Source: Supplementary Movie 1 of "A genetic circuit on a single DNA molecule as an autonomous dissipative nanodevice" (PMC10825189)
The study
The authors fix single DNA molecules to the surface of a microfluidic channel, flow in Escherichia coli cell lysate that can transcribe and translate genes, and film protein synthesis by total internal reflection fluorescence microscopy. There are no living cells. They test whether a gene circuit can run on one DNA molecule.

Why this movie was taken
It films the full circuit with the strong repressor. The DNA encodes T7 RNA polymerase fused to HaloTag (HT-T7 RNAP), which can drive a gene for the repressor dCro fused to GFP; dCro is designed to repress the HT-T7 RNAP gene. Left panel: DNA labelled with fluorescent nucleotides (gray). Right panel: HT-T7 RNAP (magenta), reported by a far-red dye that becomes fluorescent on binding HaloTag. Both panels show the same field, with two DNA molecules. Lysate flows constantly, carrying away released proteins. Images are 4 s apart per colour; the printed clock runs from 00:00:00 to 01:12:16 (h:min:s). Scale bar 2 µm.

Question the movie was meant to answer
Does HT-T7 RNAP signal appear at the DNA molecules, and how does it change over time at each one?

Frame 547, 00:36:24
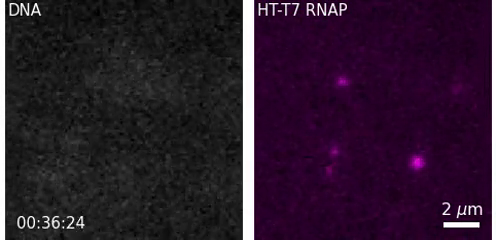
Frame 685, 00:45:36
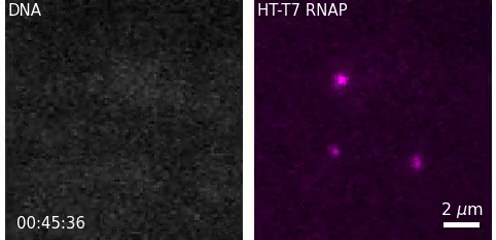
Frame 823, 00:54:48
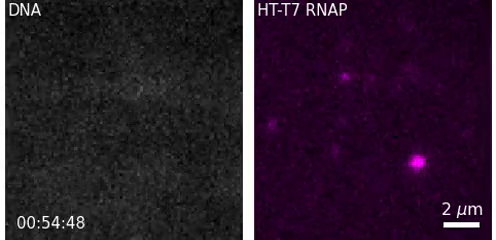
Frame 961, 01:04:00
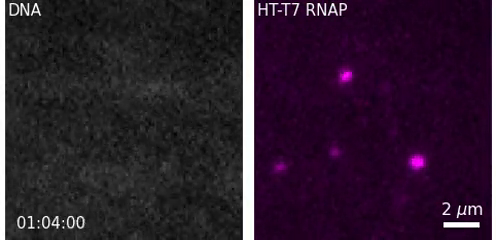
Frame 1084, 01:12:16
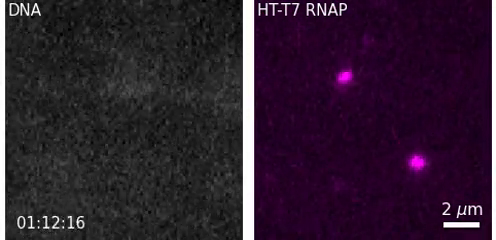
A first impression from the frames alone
HT-T7 RNAP returns off-centre, then spans two positions; bridging begins earlier than the notes say. Seen: signal returns about 0.35 µm from its earlier position (frames 823, 867, 898), while the partner and the off-DNA spot stay in place. At frame 929 (1:01:52) it is already a diagonal streak reaching back to the original position, about 1.5 min before the 1:03:20 given in the notes. It is compact again near the shifted end by frame 960, then elongated and very bright at 1022 and 1053. Inference: alternating compact and stretched shapes fit one extended object, such as DNA with a second anchor or a loaded mRNA reaching from the gene, better than a protein stuck at random nearby. Two separately fluctuating spots remain possible. The choice decides whether the gene was silent for about 4 min or much longer.

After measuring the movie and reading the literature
Protein spot restarts beside its old position
At one DNA molecule, newly made protein reappears after a quiet spell about a third of a micrometre from where it had been and later fills both positions; one of five molecules in the weak-repressor movie makes a similar jump, so strong repression is not needed for it, but what holds the protein at the second place was not tested.

What cannot be shown comes first. There is no mRNA label, no lasting DNA label and no DNA-free control, so what holds the protein at its second place is inferred.

What is seen is solid. At the upper-left DNA molecule HT-T7 RNAP does not restart where it stopped. Its spot lies at (341.0, 79.7) px up to frame 735 and about (346.3, 76.7) from 839 to 925, 0.35 µm away, while the partner and an off-DNA spot stay put. During that time the original position is dark (amplitude 7.7, then 0.0, against 124.9 before). The streak at 929 is real, present at 929 and 931 and absent at 925 and 933, but brief; lasting elongation starts at about 951-955, as the notes say. After 963 about a third of the light comes from the original position, against 0-3% at false positions beside the equally bright partner.

The first reader's choice of one extended object is not established. Simulations of two fixed sources give a spacing of about 7 px and nearly unrelated amplitudes; a rod or sliding spot gives smaller spacings and strong opposition. The movie gives 7.5 px and weak correlation, nearest to two sources. Against this, a third centre still improves the real fit, and the shifted spot wanders by about 0.1 µm, so two fixed points are too simple. The signal lasts 18 min, far beyond the 1.5 min bleaching time, so it is renewed. A dim second DNA remains possible.

How general is it? Clear displaced restarts occur at 2 of 7 sites, one of them with the weak repressor (0.43 µm). Of 20 successive burst pairs, 17 restarted within 0.25 µm. Two-position filling occurs at 1 of 7. In Movie 2 off-DNA spots are commoner and one outshines site 2 (155 against 151), and one other site moved 2 px the same way, so that repeat is weaker evidence.

The paper shows part of this without comment: in the Fig. 5b overlay the upper-left protein is displaced from its DNA while the lower-right pair coincides. Trace I appears to be this molecule, as intensity only, and the pipeline averages positions within a cluster. What is left is modest: total signal was low for about 4 min, with a faint glow, whereas the original position was dark for 12-14 min. Raw frames, a durable DNA label and an mRNA probe would decide the cause.

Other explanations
1. One extended object (first reader): about 20%. For: third centre or free ellipse improves the fit; wandering of the shifted position. Against: rod and sliding-spot simulations give too small a spacing and strongly negative correlation. Only one version of each was simulated, two runs each, without video compression, so other shapes (for example a loop with two loaded ends, which is nearly the leading reading) are not excluded.
2. A second, dim or unlabelled DNA molecule beside the first: about 15%. For: this DNA spot is brighter (213-274 against 125-188); streptavidin can join biotin-DNAs (general knowledge); a two-centre fit puts 13-25% of DNA light at the second centre, which is unreliable at this spacing but goes this way. Against: the DNA spot is no more elongated (1.05-1.18) than its partner (1.11-1.34 in the early frames), with a steady centroid while it bleaches.
3. Random protein sticking: about 8%. Against: in Movie 1 off-DNA spots peak at 102 against 211-214 on site, and about four lasting off-DNA spots in about 142 µm2 give about 2% chance within 0.45 µm (chance by hand). For: the brightness argument fails in Movie 2, where one off-DNA spot reached 155, above site 2's own 151, and there were about 25 multi-window off-DNA clusters (about 11% chance per site by the same sum), so the Movie 2 jump is weaker evidence.
4. Drift, saturation or compression: about 2%; partner, off-DNA spot and false-centre control argue against.

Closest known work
PMC10825189 (source; opened) is nearest: same molecule, same tethering by RNAP-mRNA-ribosome, pooled positions, offset visible but unremarked in Fig. 5b. Left as new: the time course (near DNA centroid, dark, displaced, both) at this one molecule and one jump in Movie 2.
PMC7648101 (opened, keyword passages): same group, single proteins from low-density DNA and co-expressional localization; no positions within one DNA in the passages read.
PMC8023806 (opened, keyword passages): nascent proteins and ribosomes in dense DNA brushes, some protein adsorbed; ensemble.
PMC4488752 (search result only): most translation in E. coli on free mRNA away from DNA; loosely related.

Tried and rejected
Drift (references fixed); saturation (partner equally saturated, round); compression blocks (present, cannot give R=0.93); overlap leakage (false-centre control 0.00-0.03); random sticking (unlikely in Movie 1, weaker argument in Movie 2); labelled second DNA at the shifted point (not excluded if dim). Frames 125-175 not counted as a shift because partner and site were both about 2.5 px higher. Two-source, rod and sliding-spot simulations were run as positive controls; they favour two sources but do not reproduce the gain from a third centre. Not measured: under-counting of the shifted signal by the authors' 3-pixel circle.

